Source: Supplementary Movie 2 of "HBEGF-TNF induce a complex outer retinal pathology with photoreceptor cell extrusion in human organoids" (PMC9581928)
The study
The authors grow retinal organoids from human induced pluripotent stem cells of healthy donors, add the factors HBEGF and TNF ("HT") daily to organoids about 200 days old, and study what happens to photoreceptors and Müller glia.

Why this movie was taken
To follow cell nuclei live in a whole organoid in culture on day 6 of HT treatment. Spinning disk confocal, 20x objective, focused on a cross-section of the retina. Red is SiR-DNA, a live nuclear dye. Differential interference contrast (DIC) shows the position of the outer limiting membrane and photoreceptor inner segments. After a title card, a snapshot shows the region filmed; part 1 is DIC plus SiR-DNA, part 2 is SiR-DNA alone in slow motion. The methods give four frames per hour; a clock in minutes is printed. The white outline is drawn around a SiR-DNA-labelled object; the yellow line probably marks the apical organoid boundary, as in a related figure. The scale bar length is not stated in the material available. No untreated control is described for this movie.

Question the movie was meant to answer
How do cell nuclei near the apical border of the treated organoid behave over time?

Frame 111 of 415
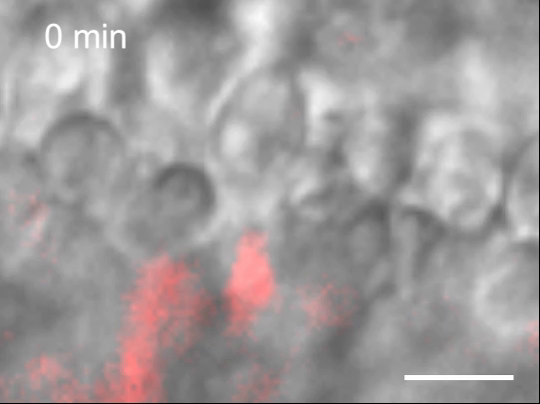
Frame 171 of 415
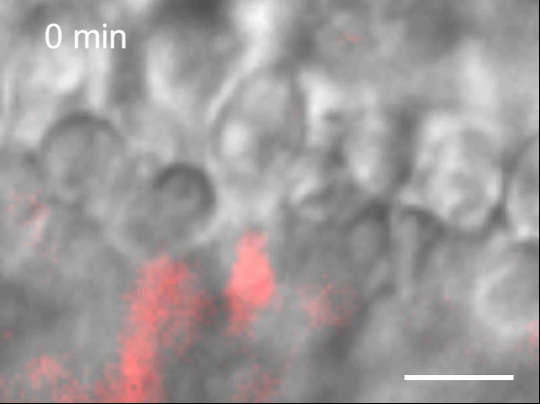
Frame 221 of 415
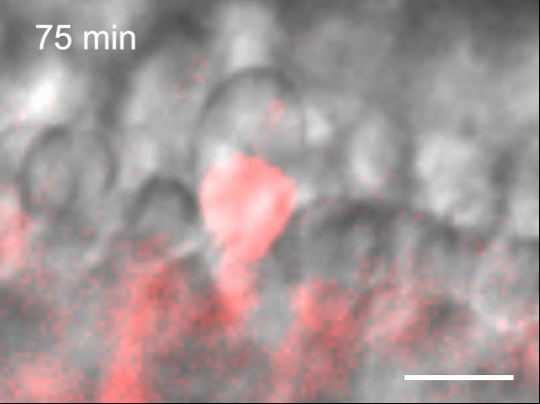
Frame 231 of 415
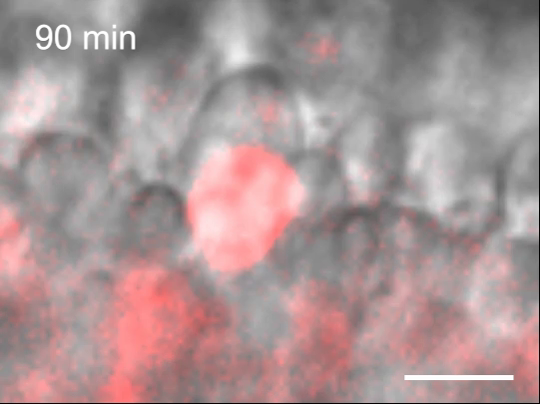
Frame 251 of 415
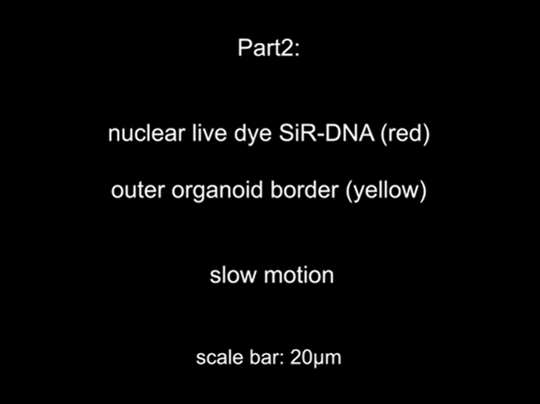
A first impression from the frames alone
The nucleus moves into its probable own inner segment, whose apical dome does not move away. In DIC, the inner-segment dome stays nearly in place from 0 to 90 min while the SiR-DNA nucleus rises from beneath it and occupies its base. If one cell owns both structures, this is nuclear translocation within an attached cell. That would make it a stage before extrusion, or an alternative to it, rather than expulsion of a cell body. The nucleus also leaves only about half of the original inner-segment length above it, without visibly lifting the dome. Either the inner-segment contents are compressed or displaced sideways, or the nucleus lies in front of or behind the inner segment. Displaced photoreceptor nuclei are known from aged and diseased retina. What is unusual here is seeing one move in, in under 90 min. That both structures belong to one cell is inferred.

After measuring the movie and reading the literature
Nucleus rises into the inner segment above it
In two of two filmed events in treated human retinal organoids, a photoreceptor nucleus slides up past the tissue border into the base of the bulb-shaped inner segment above it while the bulb's top rises only slightly; the source paper already films this as cell extrusion and its electron micrographs show comparable stages.

What cannot be tested comes first. These movies have one optical plane, no membrane marker, no later frames and no untreated time-lapse. They cannot prove that the nucleus and the inner segment above it are one cell, nor whether that cell later leaves.

A photoreceptor normally keeps its nucleus below the outer limiting membrane and its inner segment above. In organoids given HBEGF and TNF, the paper says photoreceptors are extruded through that membrane. The reader noticed that the inner-segment dome over the filmed nucleus does not leave.

In 2 of 2 filmed events the nucleus enters the base of the dome. In Movie 2 the apex-to-nucleus gap falls from 150 to 60 pixels, mostly between 30 and 60 minutes; in Movie 3 it falls from 135 to 95. Red appears strongly in the dome base but weakly in neighbouring regions. About half the inner-segment length is left in Movie 2, but about 80% in Movie 3.

'Does not move' needs narrowing. Relative to neighbours the dome rises about 8 pixels in Movie 2 and 7 in Movie 3, some 9-13% of the nucleus's travel. That is within the spread among neighbours, yet it has the same sign twice.

Several features mislead. Focus changes early. Red rises in the background and saturates, so swelling cannot be read. The yellow border slides basally far more than the tissue. Snapshot and crop scale bars disagree about twofold, and crop matching does not settle this.

The best explanation, about 75% for these two events, is one cell's nucleus passing into its own inner segment as an early stage of extrusion. DIC shows a bulb-and-stalk outline around the nucleus. The paper's micrographs show three matching states in single cells: nucleus below the inner segment, in a bulb still rooted through the junctions, and filling the bulb. Their time order is inferred. A nucleus from a cell in front or behind remains the main rival. Compression of inner-segment contents is not shown, and the driving force is untested. 'Alternative to extrusion' is unsupported.

The source paper holds nearly all of this: both movies label the pair, and the micrographs stage it. Supplementary Fig. 5 counts displaced cells but does not measure the dome. The nearest outside work, in developing mouse rods, has nuclei moving apically at similar speed in cells anchored by an apical process. What is left as new is small: a measured near-stationary dome in two events, and a caution that 'extruded within 90min' describes passage of the nucleus, not release of the cell.

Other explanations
1. The nucleus belongs to another cell in front of or behind the dome: about 18%. For: single plane, focus shift, no membrane label. Against: matched width and axis, bulb-and-stalk outline, 2 of 2 events, TEM of single cells.

2. Apparent motion from focus or drift alone: about 5%. For: DIC and red change with time. Against: in Movie 2 all five neighbours end basal while the nucleus goes 92 px apically; an hourglass-like neck occurs in both movies.

3. Other: about 2%.

Separate questions of fate and mechanism within the best explanation. A nucleus that stays parked in an attached cell: perhaps 10%, untested; TEM e3 is still rooted, but e4 shows cells lying free above the inner segments. Inner-segment contents compressed: unsupported, since one plane gives no volume and cytoplasm may move around the nucleus or into the stalk.

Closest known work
Nearest: the source, PMC9581928 (opened): same two filmed events plus TEM of nuclei inside still-rooted bulbs. Left as new: only the measurement that the dome is lifted about 9-13% as far as the nucleus in 2 of 2 events.

PMC8356022 (opened): developing mouse rods anchored by an apical process make rapid apical nuclear moves, 0.3-1.2 um/min for about 1 h, dynein-1-dependent. Same: nucleus moves while the apical end stays (here about 0.2-0.4 um/min at 30-60 min, depending on scale). Differs: development, and no entry into an inner segment in the passages read.

PMC10597801 (opened): CRB1-mutant human organoids with more photoreceptor nuclei above the OLM; fixed tissue, no motion.

PMC3465324 (opened): LINC complexes position mouse cone nuclei; loss displaces them basally. Cites older human reports of displaced nuclei (Lai 1982; Pow & Sullivan 2007), seen as titles only.

PMC12831147 (opened): AO-OCT after macular hole surgery; different event.

PMC10196395 (search result only): mouse organoid pathologies, not opened.

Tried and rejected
Drift as the cause: rejected for Movie 2. 'Dome entirely still': narrowed, because a 7-8 px lift relative to neighbours appears in both movies. Yellow line as a fixed border: rejected, it shifts with the nucleus. Brightening as chromatin change: rejected as unreadable (background rise, saturation). Scale check by matching crop to snapshot: inconclusive in Movie 2 (r 0.43); in Movie 3 (r 0.77) the two bars disagree by about a third if both are 10 um. First nucleus segmentation fragmented at 45 and 75 min; lower threshold used in a check. Ten searches (17-19, 22, 23, 28-30, 34, 35) found no other live record; the index covers openly licensed titles and abstracts only.

